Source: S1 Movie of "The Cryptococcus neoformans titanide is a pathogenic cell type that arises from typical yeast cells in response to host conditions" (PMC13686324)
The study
C. neoformans, a fungal pathogen that usually grows as a budding yeast, can take several cell forms that differ in size and shape. The authors use microscopy and microfluidics to study these forms in host-relevant culture. By their size classes, typical cells are 5-7 µm and titan cells are larger than 10 µm; they also study a small oval form of 2-4 µm.

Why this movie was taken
It follows a population under titan-inducing conditions. Strain H99 cells (captioned "24-hour", probably meaning induced for 24 h beforehand, but this is not certain) sit in a microfluidic chamber perfused at 1 µl/min with PBS plus 10% heat-inactivated fetal calf serum at 5% CO2. The repeated paired outlines are the pillars of the cell traps. It is one greyscale panel, apparently transmitted light, with no fluorescent marker mentioned. The printed clock runs from 00:00 to 24:00 (read as hours:minutes), over 97 frames, so about 15 min apart. Scale bar 10 µm.

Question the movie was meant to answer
How do the cells behave over a day in this medium, in number, size and division?

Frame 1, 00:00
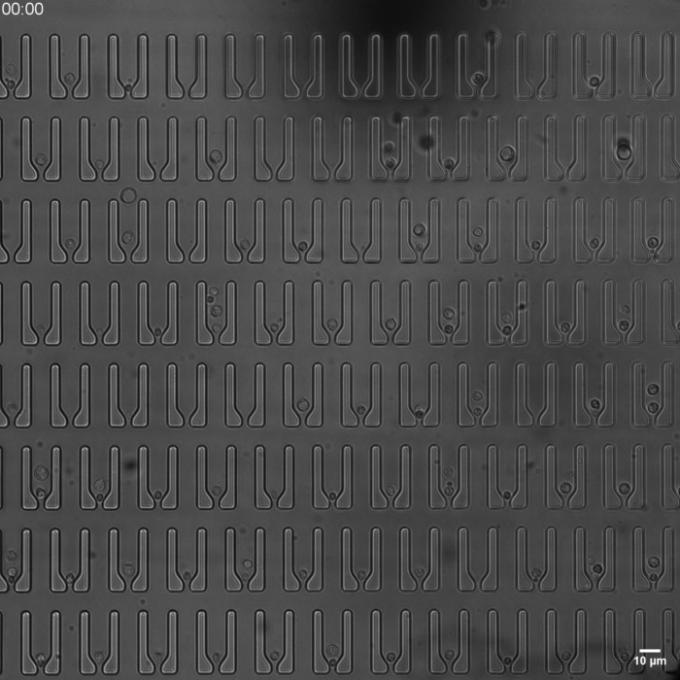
Cryptococcus neoformans is a walled yeast, usually surrounded by a polysaccharide capsule that plain transmitted light does not reveal. It normally multiplies by budding: a mother builds a smaller daughter at one site, passes a nucleus into it and separates. In other work, nutrient-poor medium with serum and CO2 signals through pathways including cAMP/PKA and pushes some cells to keep growing and replicate DNA without dividing, becoming polyploid titans with thick walls and a large vacuole. Such titans can still bud off much smaller daughters. This experiment asks how trapped cells divide their resources between enlargement and budding while perfusion renews the medium, and flow may carry off daughters small enough to pass through the narrow trap outlets.

At the start the population is sparse and mixed in size. Most occupied traps hold one or two round cells, and many are empty. Against the scale bar, most cells are about 4-6 µm across and a few reach roughly 7-8 µm, so I see no clear titan above 10 µm, even if the cells were pre-induced for 24 h. Some cells touch smaller ones, but a single frame cannot separate attached buds from neighbours packed together. Differences in cell darkness partly reflect focus, so they are not a safe guide to viability.

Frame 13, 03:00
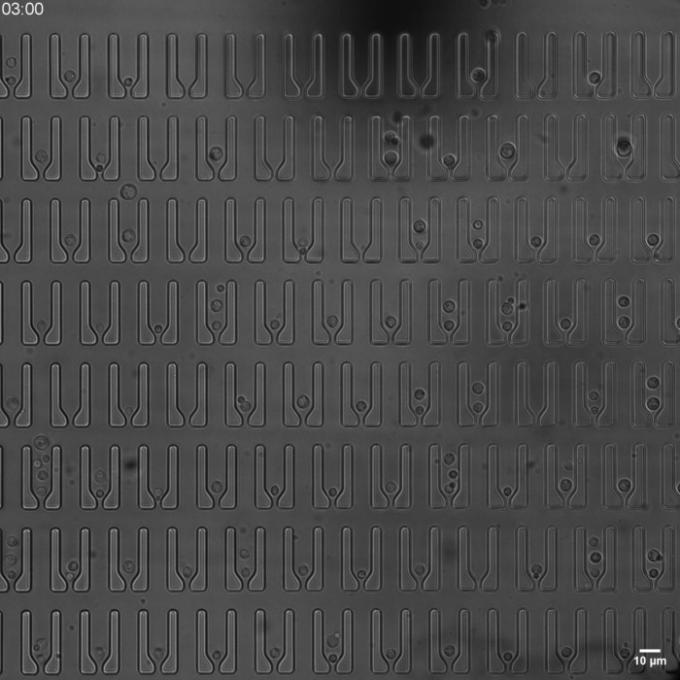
Over these three hours the population changes mainly by modest growth and by cells moving between traps, with little budding and no cell crossing 10 µm. Many single cells stay in place and gain only about 0.5 µm or less, sitting a little higher in the funnel as an expanding sphere would.

At least one cell is already cycling. An empty mid-field fifth-row trap receives a single cell by 02:30 that carries a small dark body on its surface. This body swells from about 2 to about 4 µm by 03:00 while staying attached, so it is very probably a bud. Flow is clearly still delivering cells: in a nearby trap, a second cell of nearly full size appears within about half an hour, too fast for a bud to grow, so it probably arrived or shifted into view. Slow growth with few buds fits early titan commitment, but it equally fits ordinary G1 growth or slow cycling in this lean medium. Raw trap counts therefore cannot stand for division.

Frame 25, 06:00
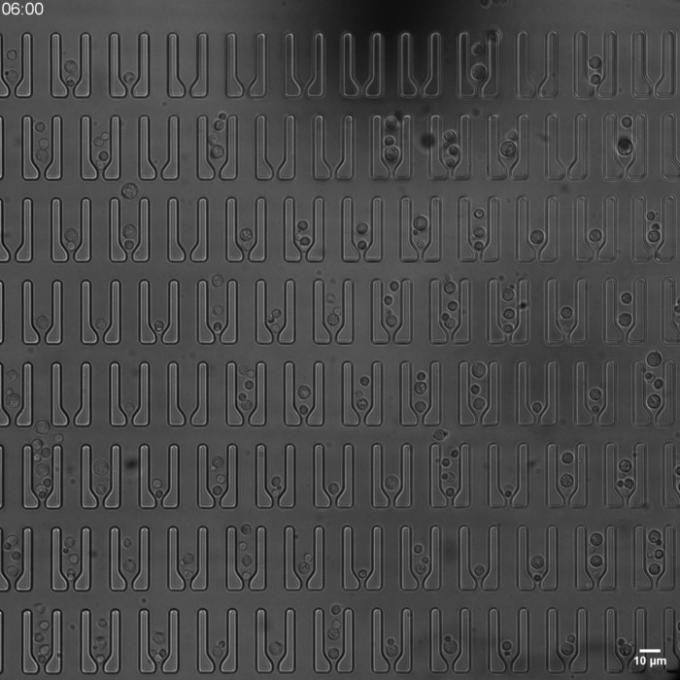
The population has moved from slow growth into active budding, so the earlier quiet phase now looks more like pre-bud growth or a lag than titan commitment. In one central trap, a lone cell carries a small bud by 03:30. The bud enlarges until about 04:30, and another small body sits between it and the mother by 05:00, leaving two smaller cells above the mother at 06:00. A single cell in the second row follows a similar course. This progression, with the mother staying nearly the same size, fits repeated daughter production about every 1.5 h, with growth probably directed into the bud.

Similar small cells now crowd many traps, most about 3-5 µm across, and the largest cells remain near 8 µm, below titan size. Flow still contributes: one empty third-row trap gains two sizeable cells between 04:30 and 05:00, too fast for budding. Some cells remain single, so division is not synchronous.

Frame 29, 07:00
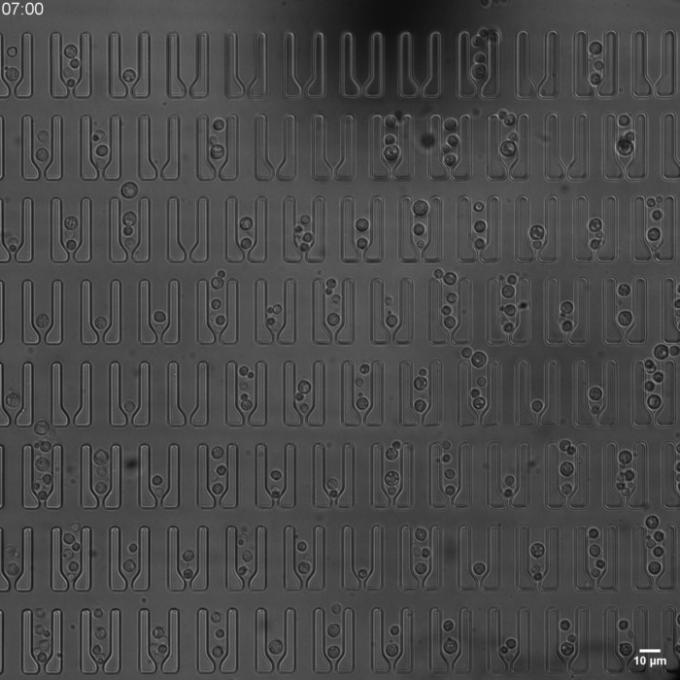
Mother cells put most of their growth into buds during this hour, but a few lone cells without a visible bud enlarge instead. In the third row, a cell about 7 µm across has a tiny body at its lower edge at 06:00. This body swells steadily to about 5 µm by 07:00, when a gap opens between the two, while the mother hardly changes. That pace agrees with the earlier estimate of about 1.5 h per daughter. It probably reflects wall synthesis polarised into the bud, followed by septation. Two large cells at the mouths of fifth-row traps also gain small neighbours that enlarge over the hour, probably buds.

By contrast, a fourth-row cell near the right edge grows from about 5.9 to 6.6 µm, and a top-row cell from about 5 to 6 µm, with no bud in view. This could be a long pre-bud phase or early titan growth; no cell approaches 10 µm.

Flow still reshuffles the progeny. Between 06:45 and 07:00 a fourth-row trap loses most of the cells above its bottom cell, while a single cell two rows down suddenly gains several companions. These may be the same cells carried downstream, so crowding in one trap still overstates local division.

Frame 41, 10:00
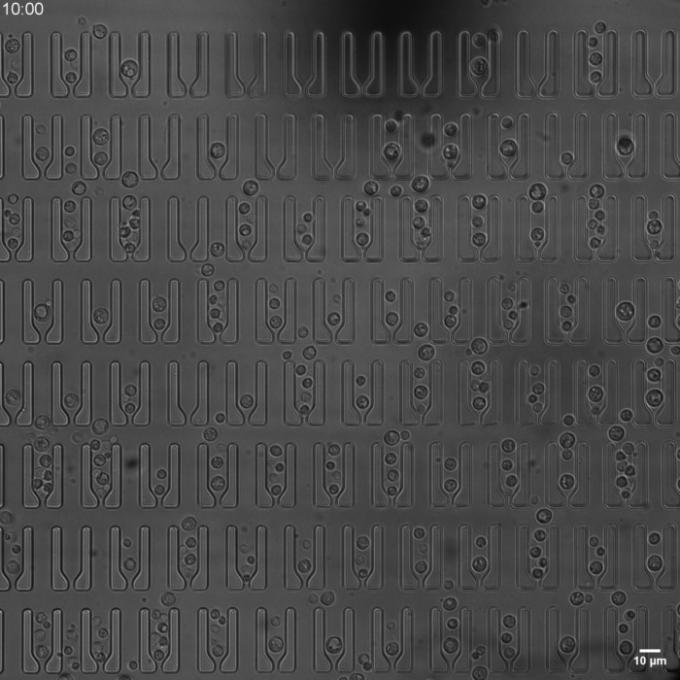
The population now does two things at once: most cells keep budding, while a minority enlarge with no bud in view. In a mid-field third-row trap, small cells appear between two resident cells from about 08:00, and by 10:00 the outer resident has been pushed beyond the trap mouth. Stepwise insertion like this fits local budding. Above the next trap, a large cell gains a small neighbour around 09:00, probably a bud, which sits apart by 10:00. Similar crowding leaves many cells between the rows.

Meanwhile the lone cell near the start of the top row grows from about 6 to 8 µm, and a fourth-row cell near the right edge from about 6.6 to 8.4 µm, both rising in their funnels. That is roughly 0.6-0.7 µm of diameter per hour, sustained across about two ordinary bud cycles without a daughter. Their coarser interiors could be vacuoles, although focus contributes. This is the best candidate so far for early titan growth, but none clearly exceeds 10 µm and ploidy is unseen. A seventh-row trap also empties, so flow still removes cells.

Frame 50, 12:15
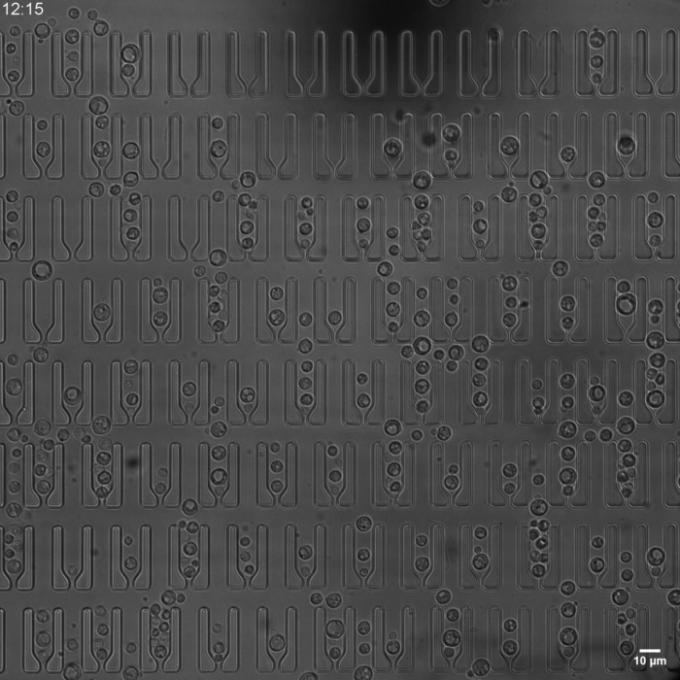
The enlarging cells re-enter budding, so enlargement and division happen in the same cells, one after the other and then together. In the fourth row near the right edge, the mother reaches about 9 µm by 11:00 without a bud. A small body is then visible at her upper edge by 11:30 and grows to about 5 µm by 12:15, while she stays near 9.3 µm. Her interior now looks clear inside a sharp rim, which could be one large vacuole, though focus may contribute. At the opposite side of the same row, a lone cell of about 8 µm shows a small, poorly focused body at her upper edge at 10:00. It enlarges and lies free above her by about 11:00, probably a daughter. Known titans can bud smaller daughters, but ploidy remains unseen here.

The enlarged top-row cell, now about 9 µm, grows a body beneath her from 11:15 and rides above it. A second-row mother is lifted in the same way from about 10:30. Buds facing the outlet can thus displace mothers, so a higher seat in the funnel does not alone prove growth. Flow still removes some cells.

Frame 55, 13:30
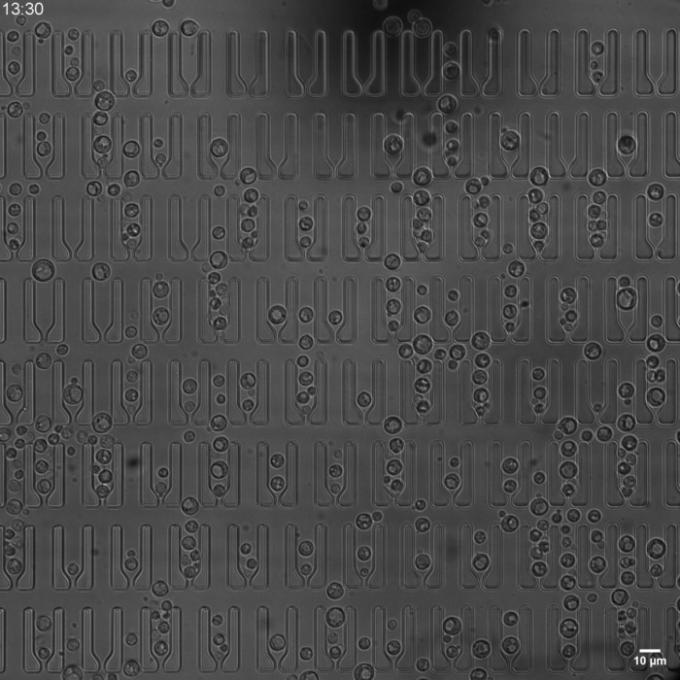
The largest cells are now completing repeated budding cycles, which strengthens the view that enlargement and division run together in one cell. The fourth-row mother, about 9.3 µm across, loses her nearly grown daughter between 12:30 and 12:45. By 13:00 a tiny new body sits at the same upper side, and by 13:30 it is about 4-5 µm across, while she reaches about 9.8 µm. Her first bud was visible by 11:30, so she repeats on about the same 1.5 h schedule as smaller cells earlier. That suggests her size has not yet slowed her cycle, though her ploidy is still unknown. A second-row cell of about 9 µm also gains a small bud by 13:30.

Another second-row mother is pushed beyond her trap mouth as small cells accumulate beneath her, probably daughters. The enlarged top-row cell and her probable daughter move out of their trap together by 12:30 and leave it empty. A small cell lands there at 13:00, carried in by flow. Outlet-facing buds may therefore expose mothers to flow, which also delivers new cells, so this view may undercount large cells.

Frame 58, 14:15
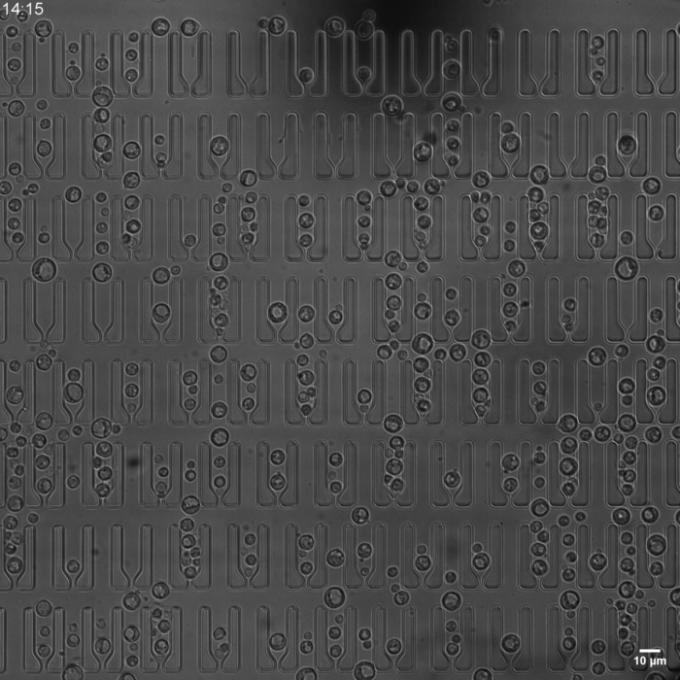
The largest mothers keep cycling through buds, now with three followed side by side. The fourth-row mother's second daughter, tiny at 13:00, reaches about 5 µm and stays attached until 14:00. By 14:15 a gap separates her from a similar small cell, probably that daughter, giving roughly 1.25 h from visible bud to separation. The second-row mother of about 9 µm carries a bud that swells steadily to about 5 µm, and a third-row mother at a trap mouth grows one from a speck at 13:45 to about 4 µm. All three mothers change little, so wall growth is probably still polarised into buds.

Between 13:45 and 14:00 the fourth-row mother shifts out of her trap to its mouth. She looked slightly elongated inside and is round outside, so the walls may have squeezed her. Her bud faced away from the outlet, so my displacement explanation does not fit here; a flow disturbance is likelier, since nearby second- and third-row cells rearranged together. At about 10-11 µm she is now a titan candidate, with ploidy unknown.

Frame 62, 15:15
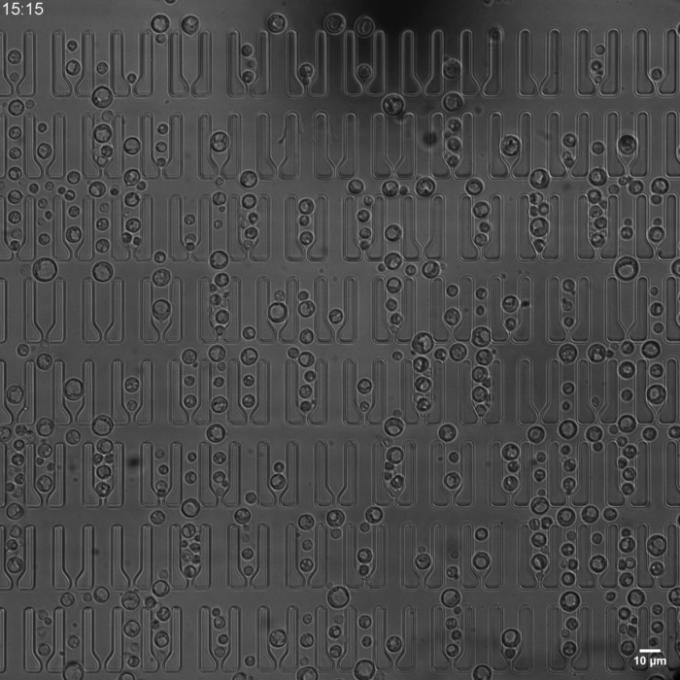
Budding continues across the population, and the two largest cells now differ: one pauses while the other probably buds. The tracked fourth-row mother, now at her trap mouth near the right edge, carries no visible bud for the hour after losing her second daughter. She widens from about 10.2 to 11 µm, so she is still enlarging. Earlier she rebudded within about half an hour, so my 13:30 inference that size does not slow the cycle is now weaker.

At the opposite end of the row, a cell of about 11 µm at another trap mouth gains a faint body on one side at 14:30, which enlarges through 15:15. It lies outside the focal plane, but its steady growth against her wall makes a bud likely. Both cells are titan-sized, with ploidy unknown.

Smaller mothers remain active: a fourth-row cell of about 9 µm gains a small body at its upper edge by 15:15, probably a bud. Another nearby, left almost alone by 14:30, has a small body growing beneath it to about 5 µm. The second-row mother loses her daughter soon after 14:15, with no replacement yet.

Between 15:00 and 15:15 one third-row and one fifth-row trap empty abruptly, so fewer cells there means washout or displacement, not death.

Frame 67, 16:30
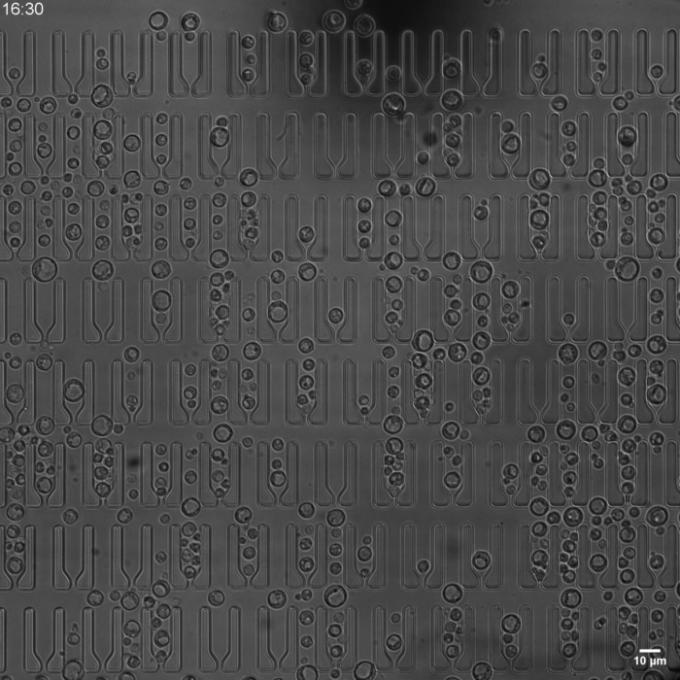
Bud production continues in mothers from about 9 to over 11 µm, including both of the largest cells. The fourth-row mother near the right edge, about 11 µm across, shows a tiny body at her wall at 16:00 after about 1.75 h without one. It is larger by 16:15 and again by 16:30, so it is probably her third bud. At the opposite end of the row, the 11-12 µm cell no longer has her faint neighbour by 15:30, probably a released daughter. A new faint body appears at the same side by 16:15 and enlarges by 16:30. Titan size therefore delays some buds here without stopping them.

The fourth-row mother with a small bud at 15:15 enlarges it to about 5 µm by 16:00 and shows a gap from a similar cell by 16:30, so her cycle still fits roughly 1.25 h. A second-row mother of about 9 µm starts another bud at 15:30 that is nearly grown by 16:30, two hours after her previous one began.

Flow abruptly strips two third-row traps between 15:15 and 15:30, while a cell of about 10 µm appears below one of them: displacement, not sudden growth.

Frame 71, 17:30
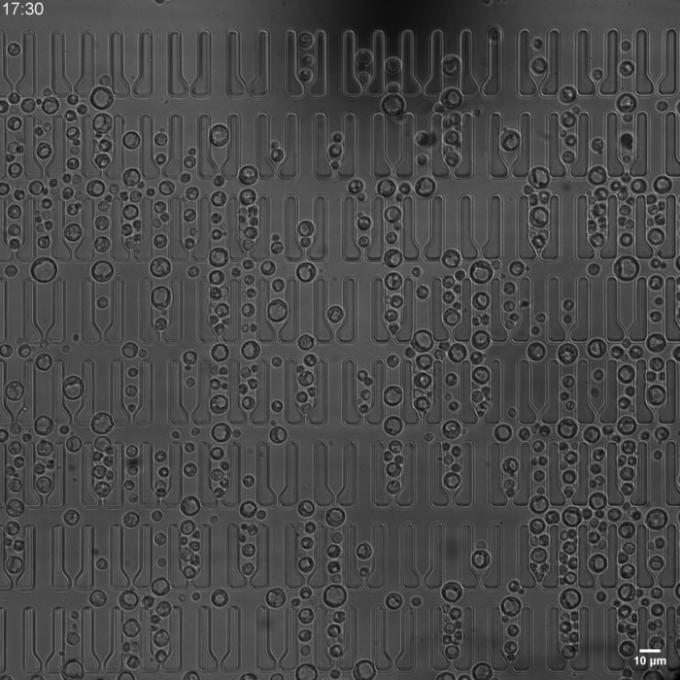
Both of the largest cells release a daughter in this interval, so titan size does not block division here, though ploidy remains unseen. Beside the right-hand fourth-row mother, now about 11.4 µm across, the bud first seen at 16:00 swells in contact with her to about 4-5 µm by 17:00, then sits clear of her from 17:15. At the opposite end of the row, the faint body against the 11-12 µm cell enlarges until 17:00. By 17:15 a small cell lies clear of her on that side, probably the same daughter. Each bud took about 1-1.25 h from first sight to separation, much as in smaller mothers.

Small cells are cycling too: a lone cell low in a fourth-row trap gains a neighbour that nearly matches it by 17:30. The 9 µm second-row mother loses her daughter by 16:45, and a tiny new bud is visible on her upper edge at 17:30.

Flow clears several large cells from above the top row, while two formerly empty second-row traps gain small clusters abruptly by 17:30, probably arrivals rather than local births.

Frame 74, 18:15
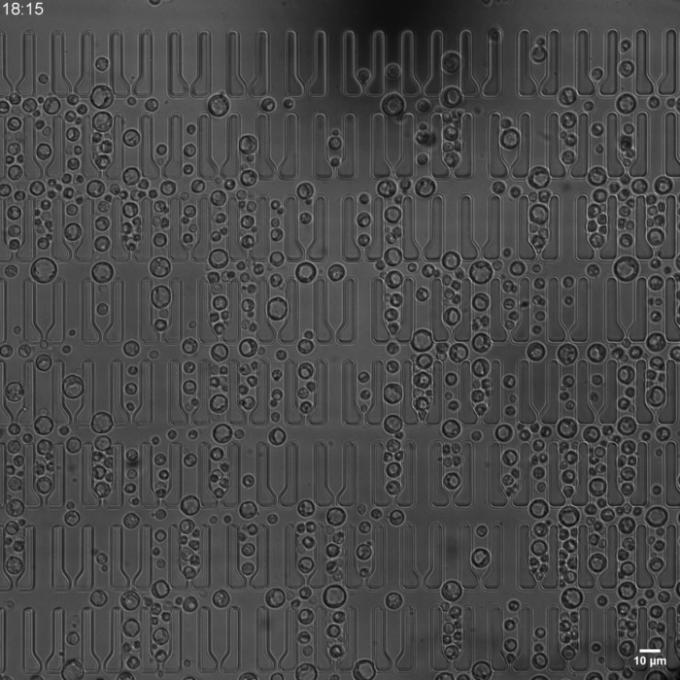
Budding continues in small and mid-sized mothers, but the main changes this interval come from flow, not growth. Between 18:00 and 18:15 several unrelated cells jump together from inside their traps to the mouths: a second-row cell of about 10 µm, a third-row cell resting above a smaller one, and a lone fourth-row cell. A large seventh- to eighth-row mother vanishes in the same step, leaving smaller cells behind. Such synchrony fits a brief pressure or flow reversal better than displacement by daughters, and it supports the explanation I preferred at 14:15.

Local births are fewer but visible. A second-row mother of about 9 µm enlarges the bud begun at 17:30 until it is nearly grown at 18:15, her third in about five hours at intervals near 2 h. A cell at a fifth-row mouth gains a small body at its upper edge that becomes distinct by 18:15, probably a new bud.

The two fourth-row cells of 11-12 µm each show no new bud about an hour after their probable daughters separated, so both have a longer unbudded phase than the half hour or less seen after one earlier division.

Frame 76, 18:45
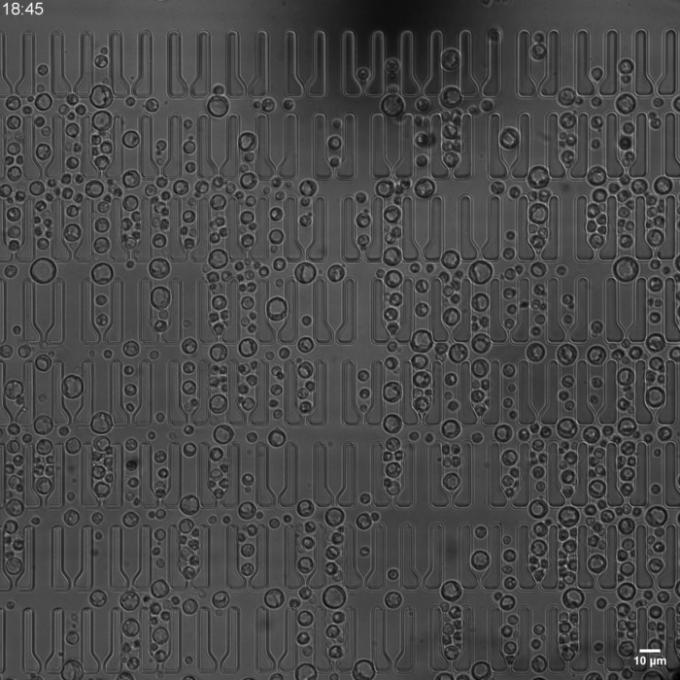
The cells are still budding across the size range, including a mother of titan-borderline size, so enlargement and daughter production remain coupled. A cell of about 10 µm at the mouth of a second-row trap has a small body on her upper edge by 18:30, which is larger at 18:45. Growth in place through the perfusion makes it very probably a fresh bud rather than a drifting cell. A second-row mother of about 8-9 µm has a body beneath her that becomes distinct through the interval. Another second-row mother of about 9 µm loses her grown bud by 18:30. Near mid-field, a smaller mother's attached daughter moves clear, probably after septation.

The two fourth-row cells of 11-12 µm stay unbudded, about 1.5 h after each lost a probable daughter. Smaller mothers vary too, so unbudded phases are not set by size alone.

Flow accounts for other gains: a fourth-row trap acquires a second near-equal cell within 15 min, and a seventh-row trap gains a string of small cells, probably washed-down progeny.

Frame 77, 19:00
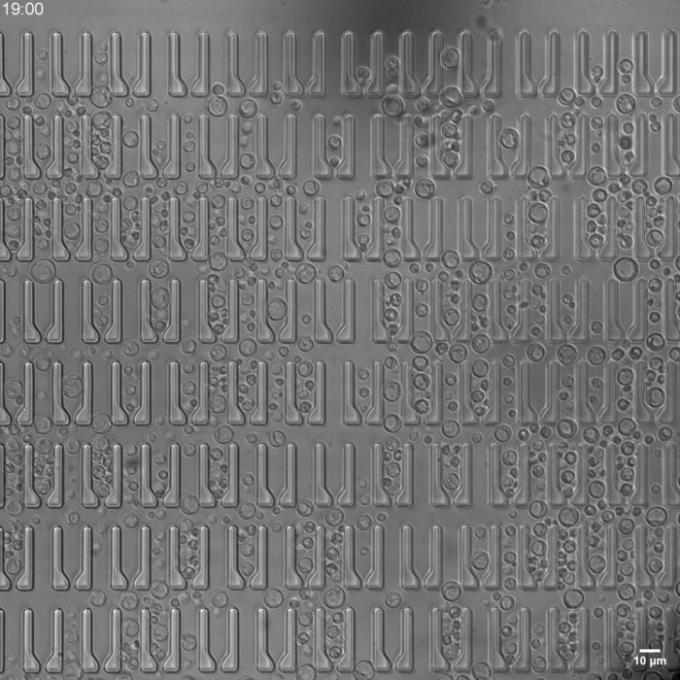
The population keeps its earlier state, with no visible wave of division, growth or death in these 15 minutes. Most cells keep their positions and approximate diameters. Many now look pale with faint rims, especially toward the left, but the whole field brightens and the trap pillars change too, so this is a focus and lighting change and not lysis, wall thinning or vacuole loss.

The mother of about 10 µm at a second-row mouth still has the small body against her upper edge. Its persistence in perfusion supports a bud, but its growth cannot be judged across the focus change. The two fourth-row cells of about 12 µm remain in place without a clear bud, about 1.75 h after their probable daughters separated, though a faint bud could now be missed.

Flow still redistributes cells: one top-row cell and its small companion vanish, and a sizeable cell now sits above the second row, probably displaced from the channel just below.

